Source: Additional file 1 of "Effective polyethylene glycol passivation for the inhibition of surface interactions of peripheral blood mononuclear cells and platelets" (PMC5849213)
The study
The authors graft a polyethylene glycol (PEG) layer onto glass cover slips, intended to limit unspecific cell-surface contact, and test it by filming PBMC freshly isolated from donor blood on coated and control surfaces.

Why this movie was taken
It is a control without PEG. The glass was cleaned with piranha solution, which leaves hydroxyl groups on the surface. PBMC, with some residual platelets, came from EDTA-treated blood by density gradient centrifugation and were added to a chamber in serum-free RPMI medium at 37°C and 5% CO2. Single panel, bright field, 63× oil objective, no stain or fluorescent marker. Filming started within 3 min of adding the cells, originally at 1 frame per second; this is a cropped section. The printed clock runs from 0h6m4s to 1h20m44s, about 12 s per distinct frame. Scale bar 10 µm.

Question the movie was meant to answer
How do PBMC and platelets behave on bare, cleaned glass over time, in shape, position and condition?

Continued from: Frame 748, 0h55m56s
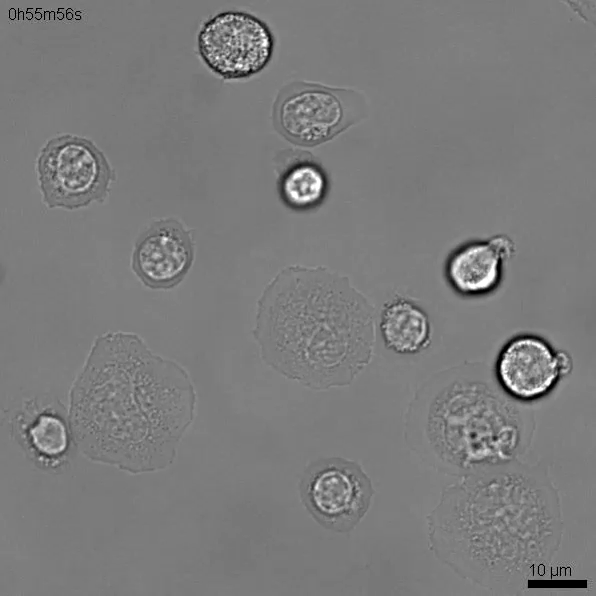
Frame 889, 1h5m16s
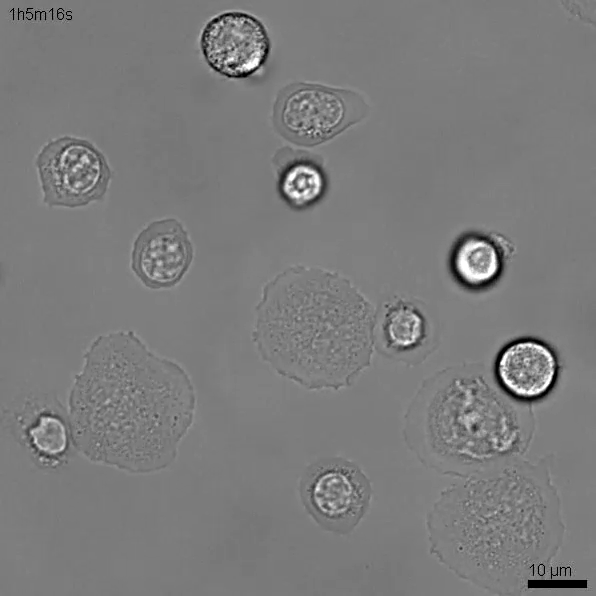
The small cell beside the central disc now probably dies, after nearly an hour on the glass. It had been almost still inside for some twenty minutes. Between about 56m24s and 58m16s its nucleus-filled body shrinks from about 39 to 22 µm², turns more refractile and leaves a collar of dark granules. A smooth, structureless pocket then swells out on one side by 58m16s, a second appears opposite by about 60m, and together they form a thin ring 10–11 µm across by 1h5m16s. The sequence repeats what the leftmost cell did at 9 to 12 minutes: condensation, a granule collar, a smooth membrane pocket, then a frozen interior. This fits nuclear condensation with ballooning of a failing membrane better than an actin-driven lamella, which in the neighbouring live cells is scalloped and keeps moving; only a viability dye could prove it.

The topmost cell bulges briefly at 57m24s, indents at 1h2m4s, then narrows by nearly 1 µm as a refractile patch gathers at its lower margin, repeating its earlier partial rounding. The lowest sphere absorbs its nub by 57m24s, fitting a bleb, and the right-hand cell alternates between round and angular around its fixed tuft.

The discs keep their margins. The formerly domed cell still reshuffles its ridges; a round, dark spot at 1h3m40s could be a macropinosome, but uptake remains unproven.

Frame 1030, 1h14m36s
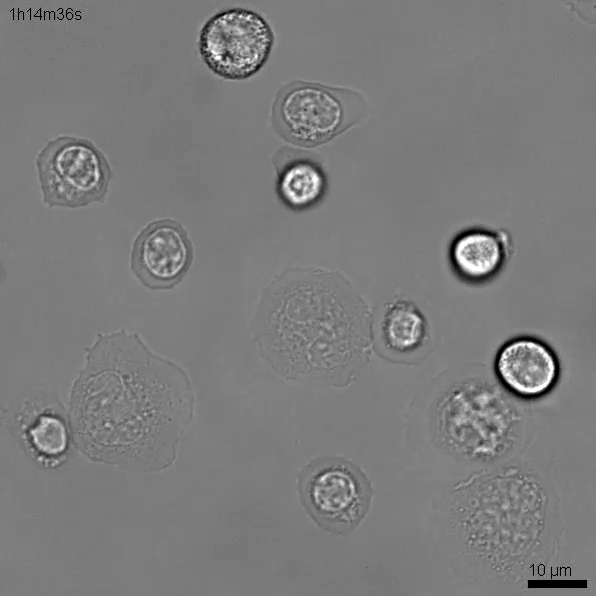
Flat cells show their nuclei while the formerly domed cell keeps folding its surface. In the lowest spread cell a coarse, blotchy oval roughly 11–15 µm across becomes plain from 1h8m28s, rimmed by fine granules, with a sharp fold at its upper edge by 1h14m36s and only a faint lamella outside. The blotches look like chromatin and the margin keeps its place, so this is probably the flattened nucleus coming into the focal plane rather than cytoplasm drawn inward. Several flat margins dim together at the end, and lobed nuclear outlines stand out in both discs, as a raised focal plane would give.

In the formerly domed cell, ridges collapse inward by 1h8m28s, then several round, dark spots appear at 1h9m56s and largely vanish by 1h13m8s. Short-lived macropinosomes would fit, since collapsing ruffles are known to enclose fluid in this way (PMC5481797), though gaps between folds could look similar.

The right-hand cell stretches into a hooked tail at 1h13m8s and shortens within 90 s, supporting an elastic tether. The topmost cell reabsorbs its refractile patch and regains nearly 1 µm, while the lowest sphere remains unspread. The small condensed cell inside its smooth ring does not change.

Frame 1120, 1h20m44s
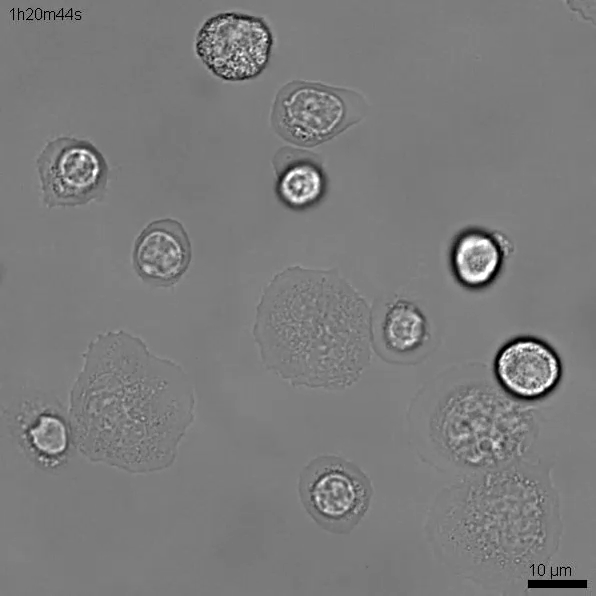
Some flattened cells are still remodelling at the end, while others are motionless. The lowest spread cell loses its upper fold, but its coarse nuclear region persists and its margin, clear by 1h17m40s, still spans more than 20 µm.

In the formerly domed cell, dark spots enlarge by 1h17m40s, become rounded and rimmed by 1h19m40s, then mostly fade. Their rims favour macropinosomes or vacuoles over mere gaps, but fluid uptake remains unproven. The topmost cell's outline turns angular and its dark rim thins without much widening, probably through cortical remodelling. In the newcomer farthest to the left, the oval nucleus rounds up within about three minutes from 1h17m, its rim brightens and dark granules collect beside it. This resembles the start of the condensation seen in the two still cells, but it makes no membrane pocket before the end, so simple rounding remains possible.

The right-hand cell hooks out its tail at 1h17m40s to 1h18m36s, then rounds up within about a minute around its tether. The lowest sphere never spreads. Bare glass therefore induces spreading in most cells, but not uniformly. Ongoing ruffling argues against widespread death, while the leftmost cell and the small cell beside the central disc, both condensed and still, have probably died.

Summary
Blood mononuclear cells use cortical tension to stay round and, once attached, can use actin-driven protrusion to flatten over a surface. On this bare glass, some had already become thin discs nearly 20 µm wide by 6m4s, while others were refractile spheres. More cells landed during the next two minutes. The leftmost cell flattened within 16 s at about 6m30s, the domed cell sank by 7m40s and later spread to about 22 µm, and the lowest spread cell advanced one side by about 4 µm by 12 min. The first newcomer spread from 9m16s, the second from about 14m20s. The topmost cell lost its refractile rim between 12 and 14 min but widened only to about 13 µm.

Spreading was not a fixed end state. The formerly domed cell folded its surface to the end, the second newcomer rounded up and flattened again, and the cell below the teardrop-shaped one stepped about 3 µm at 35m. The right-hand cell repeatedly lengthened and rounded around a tether, and the lowest sphere never spread. Two cells stopped: the leftmost condensed at 9 to 11 min and the small cell beside the central disc at 56 to 58 min; each then put out a smooth membrane pocket and stayed still. The teardrop-shaped cell kept its outline but still moved granules inside.

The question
The movie answers partly. For PBMC shape and position the answer is clear: 6m4s, 22m28s and 1h20m44s show most cells flattening, at very different times, and staying within about 6 µm of where they attached. The lowest sphere and the right-hand cell show that spreading was not universal.

Condition is mixed. Moving ruffles and relocating granules show that several spread cells live on. The two condensed, still cells have probably died, one within minutes and one after nearly an hour; without a viability dye, and without counts, neither death nor its frequency is proven. Platelet behaviour is not answered, because I could identify none confidently. In the companion movie on PEG, cells stay mostly compact for an hour and small, platelet-sized bodies remain visible, so the broad flattening belongs to the bare surface.

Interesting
1. The formerly domed cell repeatedly forms ridges and rounded, dark spots (14m4s to 16m12s; 1h9m56s), some with rims (1h17m40s to 1h19m40s). These could be macropinosomes, since collapsing ruffles are known to enclose fluid (PMC5481797), perhaps as a monocyte probes glass it cannot engulf. I am confident of the ridges, less so of uptake. Fluorescent dextran, an actin reporter and EIPA, which inhibits macropinocytosis, would test it.

2. The right-hand cell stretches and rounds around a ragged tuft (46m28s, 1h13m8s, 1h17m40s to 1h20m44s). This could be a uropod or a local adhesion. I am fairly sure of the tethering, unsure of its identity. Interference reflection microscopy would show contact; CD44 and integrin labels, with myosin inhibition, would separate the explanations.

3. Two cells go through the same sequence nearly 50 min apart: the nucleus condenses by over a third, dark granules ring it, a smooth pocket swells out, and the interior freezes (leftmost, 8m52s to 12m; small cell beside the central disc, 56m24s to 1h5m16s). Pyknosis with ballooning marks necrosis in serum-starved cells of another type (PMC3660451). I am sure of the sequence, fairly sure it is death, and unsure whether the glass, the missing serum or the isolation causes it. Propidium iodide with calcein on bare and PEG-coated glass, with and without serum, would show when membranes fail and why.

